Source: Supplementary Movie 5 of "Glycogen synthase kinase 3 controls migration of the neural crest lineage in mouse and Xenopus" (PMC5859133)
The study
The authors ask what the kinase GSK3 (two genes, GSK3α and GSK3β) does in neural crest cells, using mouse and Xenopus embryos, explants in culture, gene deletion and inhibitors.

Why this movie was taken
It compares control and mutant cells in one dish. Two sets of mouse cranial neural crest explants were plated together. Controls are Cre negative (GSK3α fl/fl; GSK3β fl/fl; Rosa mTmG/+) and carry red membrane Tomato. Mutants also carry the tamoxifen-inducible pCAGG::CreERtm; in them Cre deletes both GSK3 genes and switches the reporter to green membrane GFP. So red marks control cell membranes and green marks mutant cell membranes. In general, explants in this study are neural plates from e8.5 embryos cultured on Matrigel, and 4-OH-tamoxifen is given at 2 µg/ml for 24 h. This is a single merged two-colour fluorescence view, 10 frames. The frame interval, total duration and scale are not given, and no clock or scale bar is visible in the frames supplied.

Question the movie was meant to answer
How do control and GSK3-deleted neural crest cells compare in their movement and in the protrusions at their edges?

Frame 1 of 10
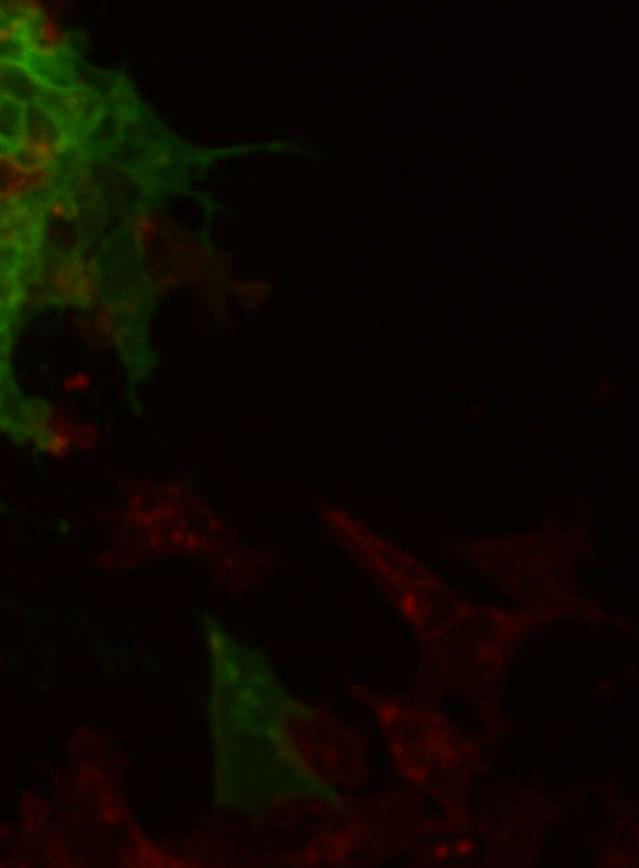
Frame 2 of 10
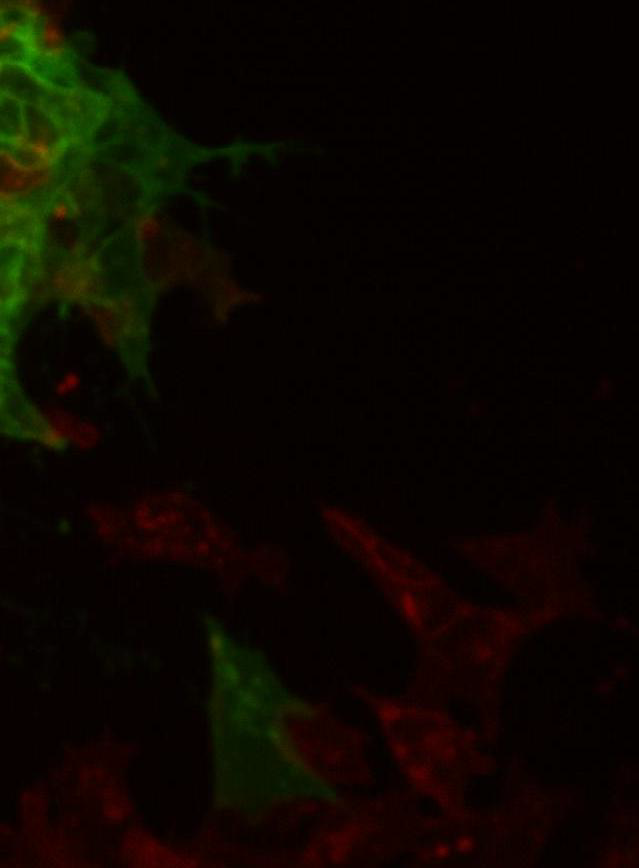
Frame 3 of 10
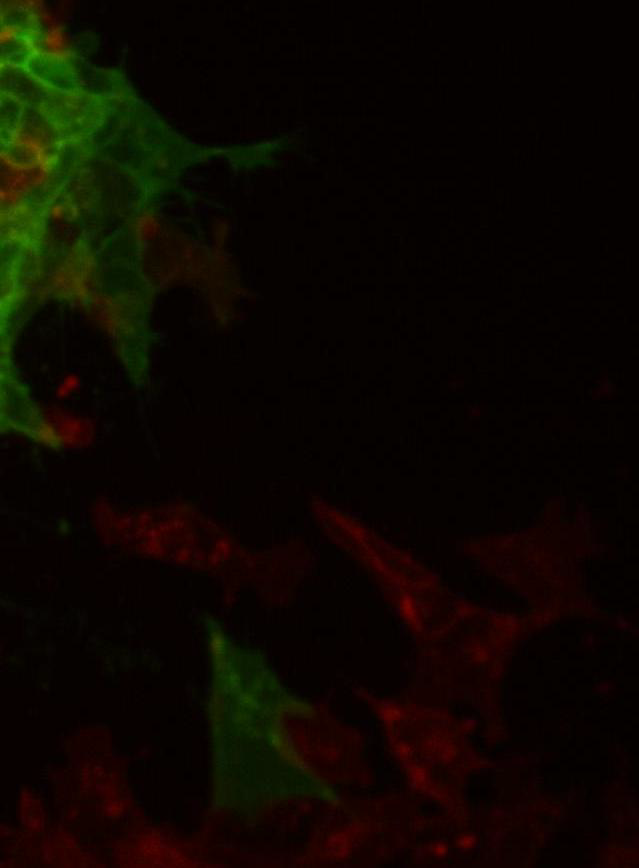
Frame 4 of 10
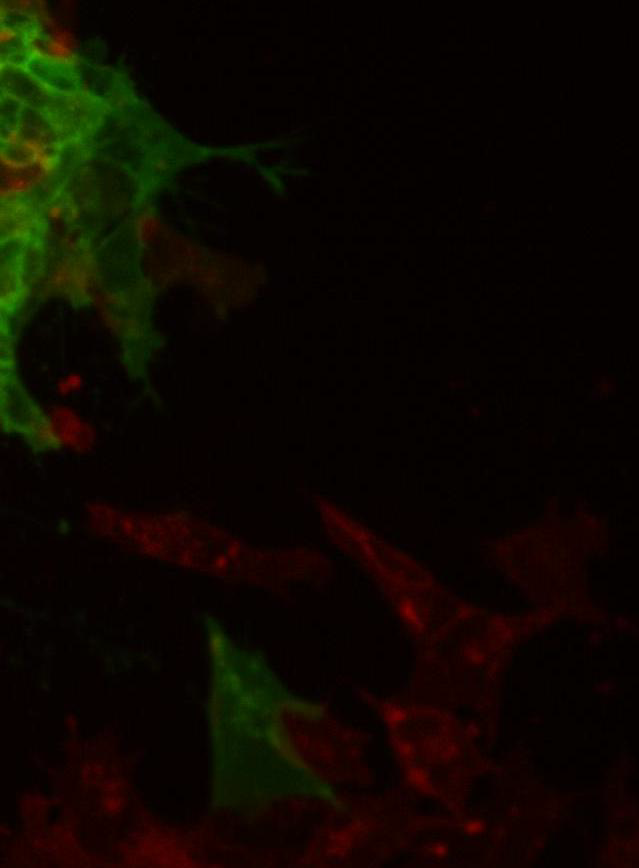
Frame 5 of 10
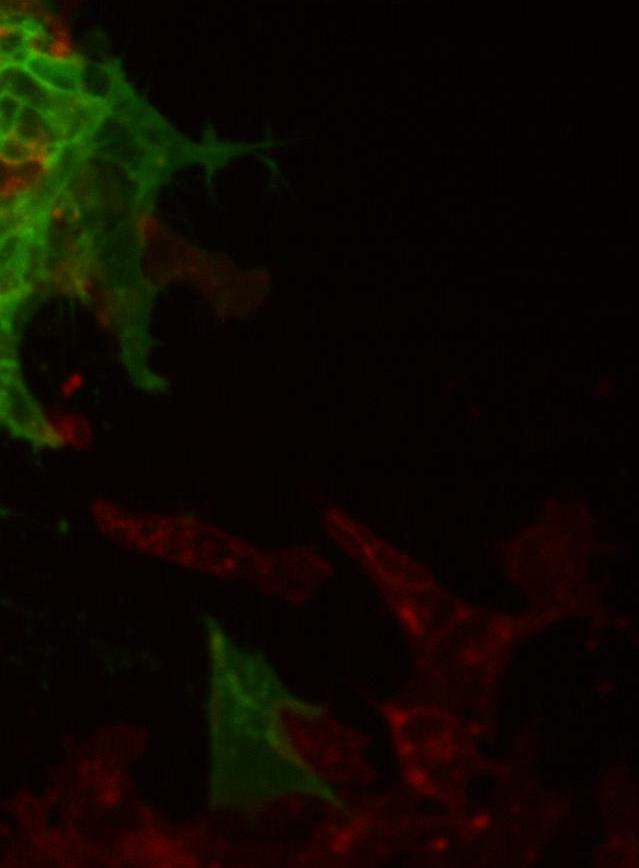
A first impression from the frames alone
Mutant protrusions switch between thin branches and wide feet at the same sites without lasting outward gain. Seen: the long process is thin in frame 1, forked in 3-4, spiky in 5, a wide foot in 6, two-armed in 7-9, and a short spiky foot with threads in 10. The lower mutant cell also alternates between blunt ends, feet and threads, while both cell bodies stay near their starting positions. Inference: GSK3-deleted cells can still build wide, lamellipodium-like tips but cannot stabilise them. That points to poor adhesion maturation or poor Rac coordination rather than loss of actin assembly. The return to the same sites suggests that leftover adhesions or microtubules bias where protrusions regrow.

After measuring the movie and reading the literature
Mutant outgrowth alternates between spikes and wide feet
One long outgrowth from a sheet of neural crest cells lacking GSK3 keeps changing between thin spikes and wider webbed feet without reaching further out, but other mutant edges and the normal cells in the same movie overlap in how long new ground is kept, and the paper already reports unstable protrusions after GSK3 inhibition.

The tests that would make this a GSK3 effect either cannot be run or came out mixed. There is one explant, no second genetic-mutant movie, no matched crowding and no actin, Rac or adhesion marker. When I counted how much newly covered ground survives two more frames at four green and seven control sites, the ranges overlapped: green 0.14-0.63, control 0.22-0.67. Two of four green sites, the upper sheet edge and the isolated green cell, behaved like controls. A smaller first test had shown a cleaner split; it did not hold.

What is seen is real. One long green process changes from thin to forked to spiky, to a wide foot in frame 6, to two arms, and to a short foot with threads. Its width at one column swings from 12 to 63 to 22 pixels while its reach shows no net gain, though its root thickens. The lower green tip also changes shape and draws back. Drift, saturation and repeated frames do not explain this. The movie brightens about 1.65-fold, which helps the late threads show up, but the feet survive rescaled thresholds.

Two parts of the claim fail or weaken. Return to the same sites is not a mutant feature: regrowth on old ground lies within the control range and is highest in a crowded control cell, which also alternates between lobes and spikes. Failure to stabilise is not general either: the wide area added to the long process in frames 6-8 is kept at 0.41-0.61, a control-like level. Still, the long process and lower tip are low overall, so a GSK3 contribution is not excluded.

The feet may be webs between spikes rather than lamellipodia; Rac1-null fibroblasts spread by such veils. A two-colour, perhaps recently recombined, neighbour makes the broadest feet, so incomplete deletion is a further concern.

The source paper covers most of this. It reports irregular, retracting protrusions and about half of BIO-treated cells with unstable lamellipodia (Fig. 5i,k), shows spiky inhibitor-treated edges (Fig. 3; Supplementary Fig. 4), and prints stills of this very process (Fig. 5m). Its text says only spiky movements remain in the genetic mutant; brief wide feet in one process are the small remainder. On mechanism, Rac misregulation fits its inhibitor data, while 'poor adhesion maturation' runs against its longer pFAK patches and persistent adhesions. Neither is tested by a membrane-only movie.

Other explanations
1. Loss of GSK3 itself makes protrusions short-lived. FOR: long process and lower tip low (0.30, 0.14); Fig. 5i,k (BIO); one BIO cell looks similar. AGAINST: 2 of 4 green sites keep new area like controls (0.48, 0.63); wide area from frames 6-8 of the long process is kept at 0.41-0.61. About 40% as a main contributor here; compatible with the best explanation.
2. Feet are veils between filopodia, not lamellipodia. FOR: spike corners and concave edges in frame 6; Rac1-null fibroblasts do this. AGAINST: no actin marker. About 55%; concerns what the feet are, so not exclusive.
3. Incomplete deletion. FOR: a two-colour cell (red about 16, green about 12 grey levels in its core) makes the broadest feet, and reporter switching does not prove loss of all floxed alleles. AGAINST: the long process is strongly green with little red; the two-colour cell also has low retention (0.25). About 20% for the green process.
4. Brightness or threshold artefact. FOR: 1.65-1.7x brightening. AGAINST: frame 5-9 shapes survive rescaling. About 5% for the feet; likely helps late threads appear.

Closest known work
Nearest: PMC5859133 (source, opened). Same cells and same kind of instability, quantified with BIO; what is left is only that at least one genetic-mutant process forms brief wide feet, where the text says spiky movements alone remain.
PMC3817791 (opened, passages): Rac1-null fibroblasts lack lamellipodia and spread by filopodia followed by cytoplasmic veils. Same shape logic; different gene and cells, and spreading rather than repeated collapse.
PMC4167701 (opened, passages): advance-retraction cycles around filopodia are normal in fibroblasts and promote adhesion maturation; no GSK3. Cycling alone is not a defect.
PMC10904226 (opened, passages): GSK3 phosphorylates the Rac regulator FilGAP, but GSK3 inhibition did not affect lamellipodia formation in FilGAP-expressing A7 cells.
PMC4713067 (abstract only): Rac1 inhibition lengthens lamellipodial cycles in sensory growth cones.

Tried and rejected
Mutant-specific low retention: suggested by a small site set, lost when more sites and wide-area-only counting were added. Same-site recurrence as a mutant feature: mutant values lie inside the control range. Spiky fraction by genotype: discarded, control windows include cell bodies. Movies 3 and 4 as replicates: same field. Brightening as the cause of the feet: rejected for frames 5-9. Literature searches returned no paper on foot lifetime in GSK3-null neural crest, within title-and-abstract matching. Windows were placed by hand and green and red thresholds differ, so absolute retention values are approximate.

